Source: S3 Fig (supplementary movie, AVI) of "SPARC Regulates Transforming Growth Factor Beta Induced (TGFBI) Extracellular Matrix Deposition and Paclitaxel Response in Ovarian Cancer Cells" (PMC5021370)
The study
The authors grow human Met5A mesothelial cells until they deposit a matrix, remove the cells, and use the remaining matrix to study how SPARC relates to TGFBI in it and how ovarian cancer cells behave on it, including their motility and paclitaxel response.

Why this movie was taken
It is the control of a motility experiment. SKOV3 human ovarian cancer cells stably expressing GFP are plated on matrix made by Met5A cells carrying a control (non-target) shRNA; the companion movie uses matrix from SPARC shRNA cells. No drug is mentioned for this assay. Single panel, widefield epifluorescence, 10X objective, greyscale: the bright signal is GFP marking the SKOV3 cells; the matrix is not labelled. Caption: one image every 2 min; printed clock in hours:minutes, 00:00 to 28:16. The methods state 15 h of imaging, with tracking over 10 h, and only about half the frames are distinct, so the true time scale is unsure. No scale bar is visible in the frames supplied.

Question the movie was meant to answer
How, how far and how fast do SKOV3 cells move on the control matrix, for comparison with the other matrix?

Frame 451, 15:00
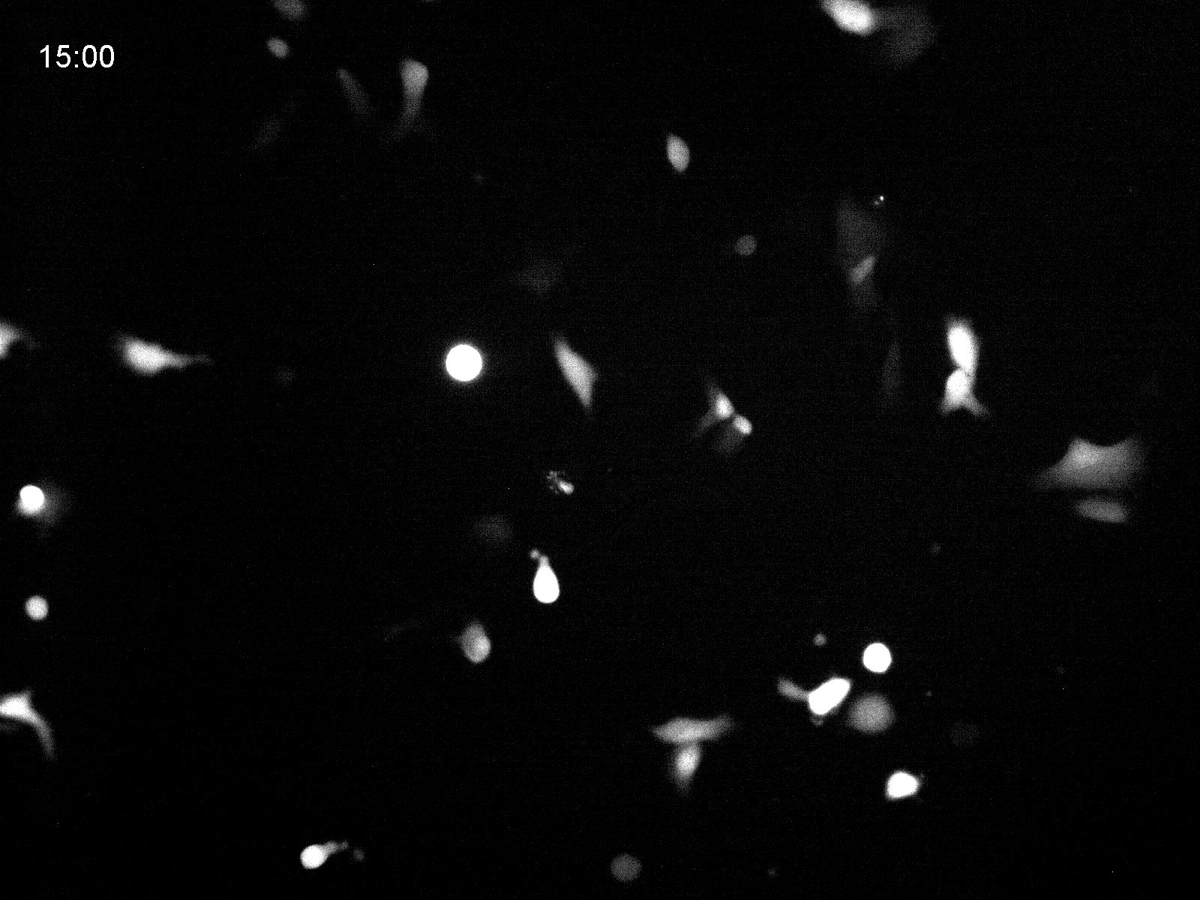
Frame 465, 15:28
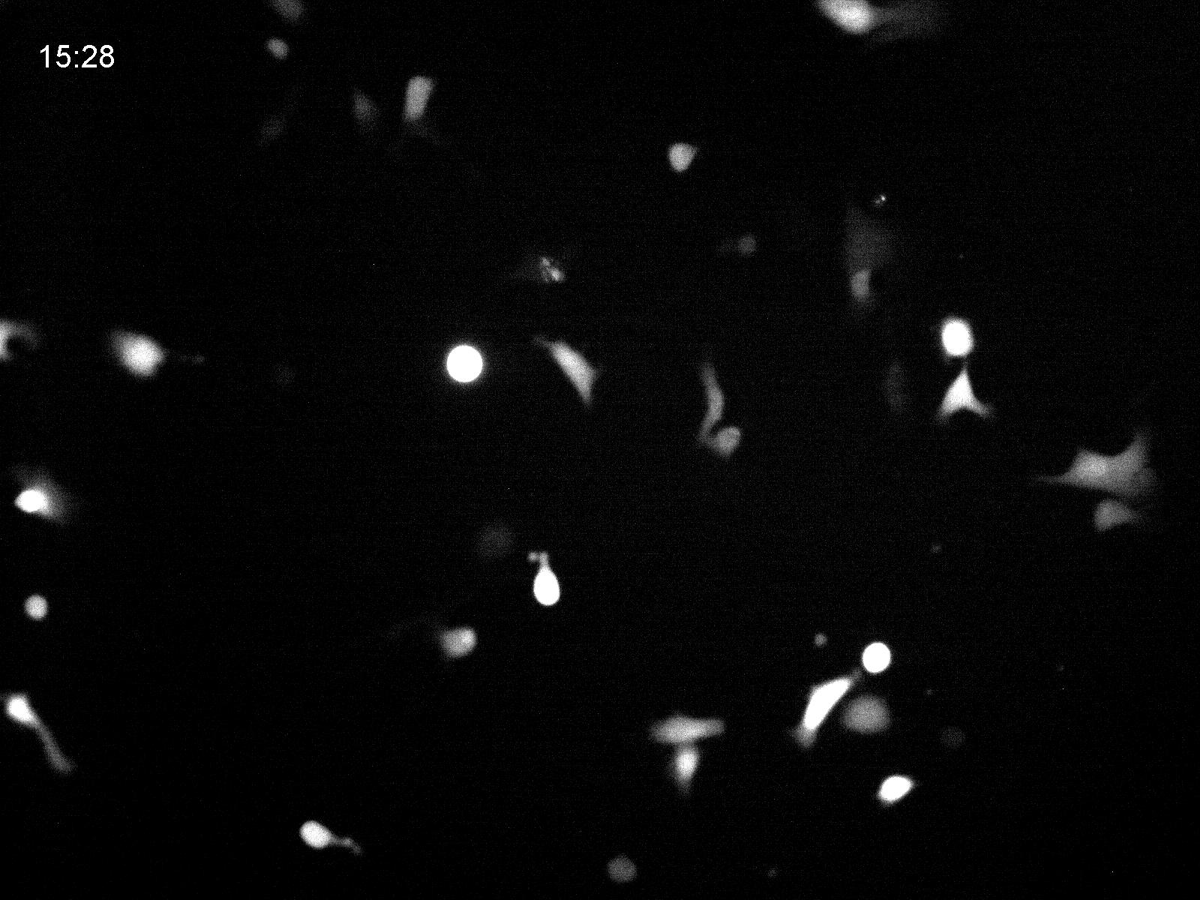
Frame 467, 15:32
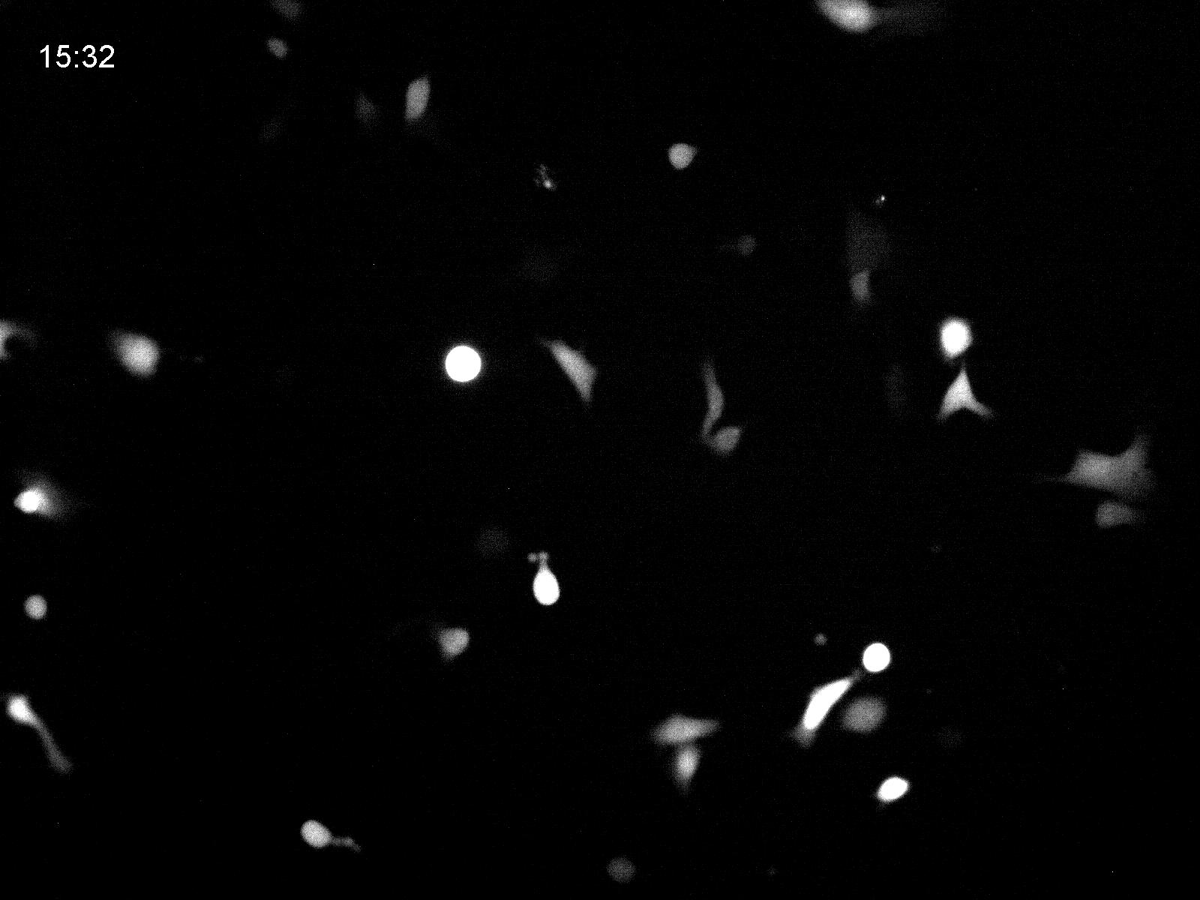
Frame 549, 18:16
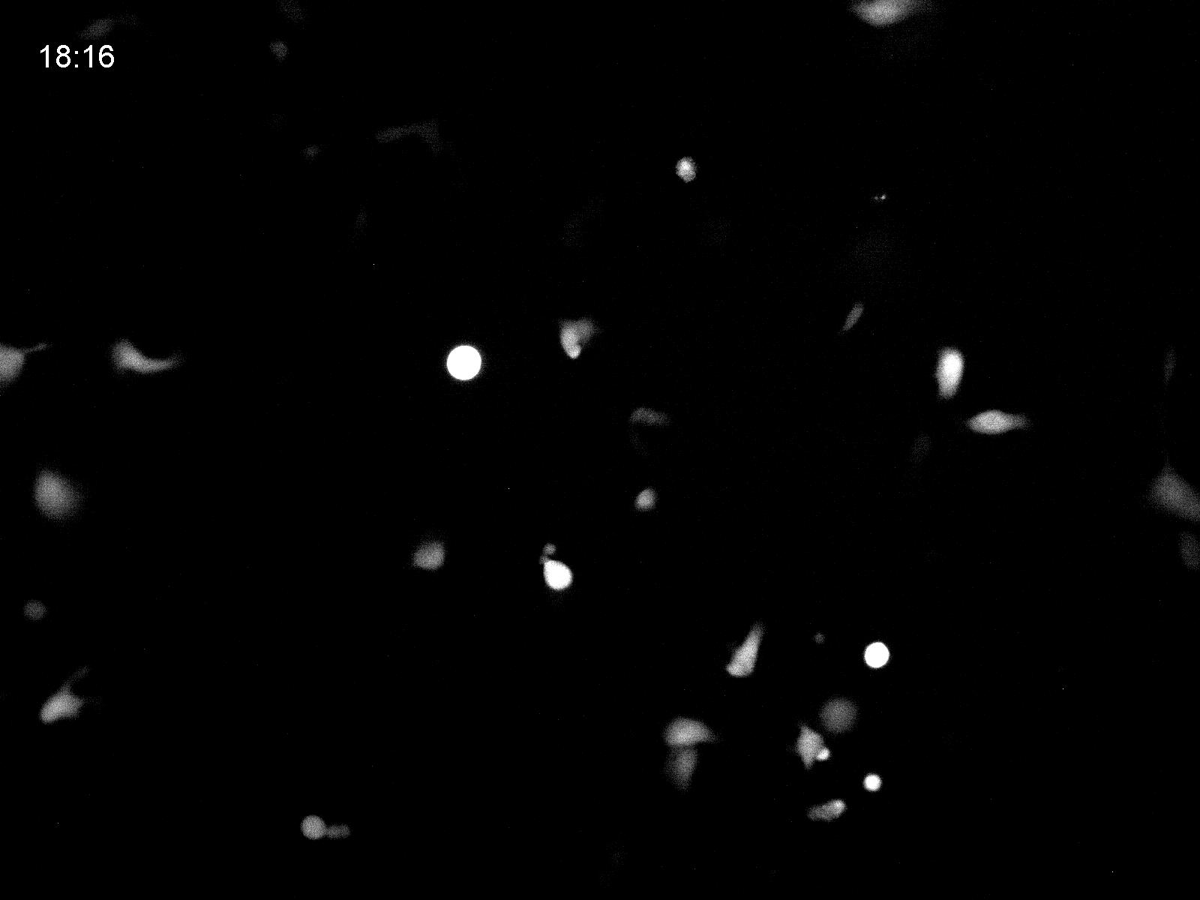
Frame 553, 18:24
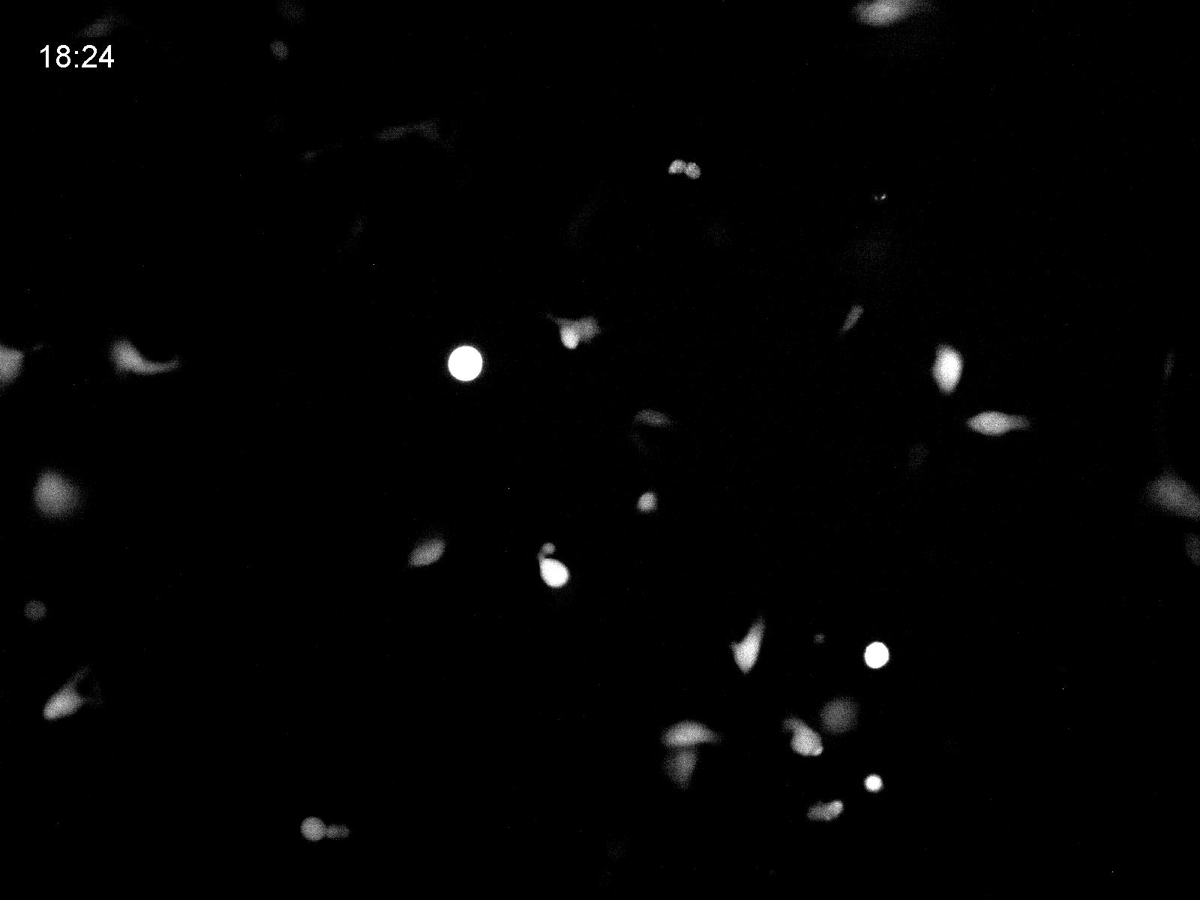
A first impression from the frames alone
Anchored terminal body swells as the main body shrinks, then the joined cell spreads there. Seen: the main body swings around an almost fixed small body (20:00-23:40). At 23:24-23:40 the terminal body is small and dim, but by 24:12 it is nearly as large and bright as the main body. By 25:04 the two form one short shape, and by 25:52 a wide dim disc. The general brightening at 24:12 cannot explain the change in relative size. Inference: cytoplasm may be driven through the neck into a firmly attached outpost, so the cell relocates by bulk transfer instead of by leading-edge crawling. Small bodies were at this tip while the dying neighbour broke up (14:32), so the terminal body could instead be an apoptotic remnant that was retained and later taken up.

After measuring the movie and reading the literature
Cancer cell pours itself into an attached knob
In one control movie, a rounded ovarian cancer cell keeps a small knob on a neck for hours, then a large share of the body's fluorescence moves into the knob and the joined cell spreads; a second cell in the same movie shows a smaller such transfer.

Not tested, and not testable here: cytoplasmic continuity by bleaching, adhesion of the knob, nuclear position, and myosin or pressure. What follows concerns two cells in one movie.

A rounded SKOV3 cell on control mesothelial matrix takes a teardrop shape with a small knob on a neck. The knob is not debris from the dying neighbour: it buds from the cell's own tip at frames 401-421, before the neighbour fragments. For hours by the printed clock (true rate uncertain) it holds roughly 4-10% of the cell's GFP, reaching 14-16% near frame 700. The body swings about 130 degrees around it; the knob also moves, but far less.

From frame 711 to 745 the knob's share rises from 0.18 to 0.50, fastest at 721-727, while the body's area falls by a third. The display brightens non-linearly in this interval. The rise nevertheless begins before the brightening, is the same at four thresholds, and survives tone correction: relative to reference cells the body loses 35-42%, the knob gains a similar amount, and the total holds to about 10%. The first reader's numerical refutation test was thus run and not met. The rise is not perfectly steady; small dips occur at 699-705, 727-729 and 745-747.

A second knobbed cell was measured in a window free of the brightening. Between frames 661 and 701 its knob rises from 0.21 to 0.39 of cell GFP; the body falls from 0.79 to 0.58 of a reference cell and the total changes by only 5%. So transfer is seen in 2 of 2 measured knobbed cells. What follows differs: in the first cell the knob puts out a dim edge and the compact body merges into it; in the second the end is unclear near the field edge. In S4, sampled only, no measurable case was found.

The first cell's disc lies between the old body and the knob, 21 px from the former centroid. Relocation is by transfer followed by spreading; 'instead of crawling' is not supported.

I favour contractile flow into a matrix-held bleb or tail remnant (0.55). Ordinary re-spreading into a retracted tail remains a close rival.

The source paper plots only centroid distance, velocity and tracks. Anchored blebs giving net cytoplasm transfer, possibly in 2D, are already described, as are conserved inflow and neck-bounded leader blebs. New here is the long-parked knob later filled on unconfined matrix: a new case of a known kind.

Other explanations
1. Apoptotic remnant later taken up: the knob buds before the neighbour fragments and gains as the body loses; 0.03. 2. Display rescaling: rise begins before the brightening, thresholds agree, tone-corrected fractions still go 0.18 to 0.49, and cell 2 transfers in a window without the jump; 0.02. 3. Two overlapping independent cells, one coming into focus: smooth filling from the neck and conserved total speak against it; no focal stack exists; 0.04. 4. Ordinary re-spreading of a rounded cell into its own retracted tail: fits every pixel, differs only in what drives the flow; 0.3. 5. Tilt or focus of a dumbbell cell: does not predict reciprocal integrated GFP; 0.04. For cell 2, later merger and spreading near the field edge could also be a dying cell or a second cell arriving (frames 801-849); not resolved.

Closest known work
Nearest: PMC3989058 (opened), review: in zebrafish germ cells, anchorage at the bleb neck lets a bleb give net transfer of cytoplasm, and a similar mechanism could operate in 2D with enough traction. Same: net transfer with a held point. Left as new: a knob parked for hours by the printed clock, and then filled, in SKOV3 cells on unconfined cell-derived matrix. PMC6391022 (opened): bleb inflation by cytoplasmic inflow with constant cell volume; same conservation, but germ-cell blebs on a scale of seconds. PMC4522647 (opened): confined melanoma cells with one very large leader bleb and thin neck; same shape, but confined and non-adhesive, contents trapped by the neck. PMC4328143 (opened): pear-shaped stable-bleb cells, which did not migrate on unconfined 2D substrates. PMC9337749 (opened): bleb review. PMC10165398 and PMC7614879 on rounding and re-spreading seen only as abstracts, not opened; the re-spreading rival was therefore less well searched.

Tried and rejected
Raw sums across 713-759 rejected because the display mapping changes. The tone-curve inversion drifts, so only fractions and reference-normalised values are used. First segmentation of cell 2 cut off its knob, redone. One reference cell was unusable for cell 2 before frame 641 because it had not yet reached that position. Cell 2 values before 611 are unreliable: the split failed in several frames. Debris as a drift marker was too faint or confused. Two S4 pairs: one is two separate cells, the other a saturated two-lobed cell that cannot be split. Searches on re-spreading and squeezing found no matching observation.

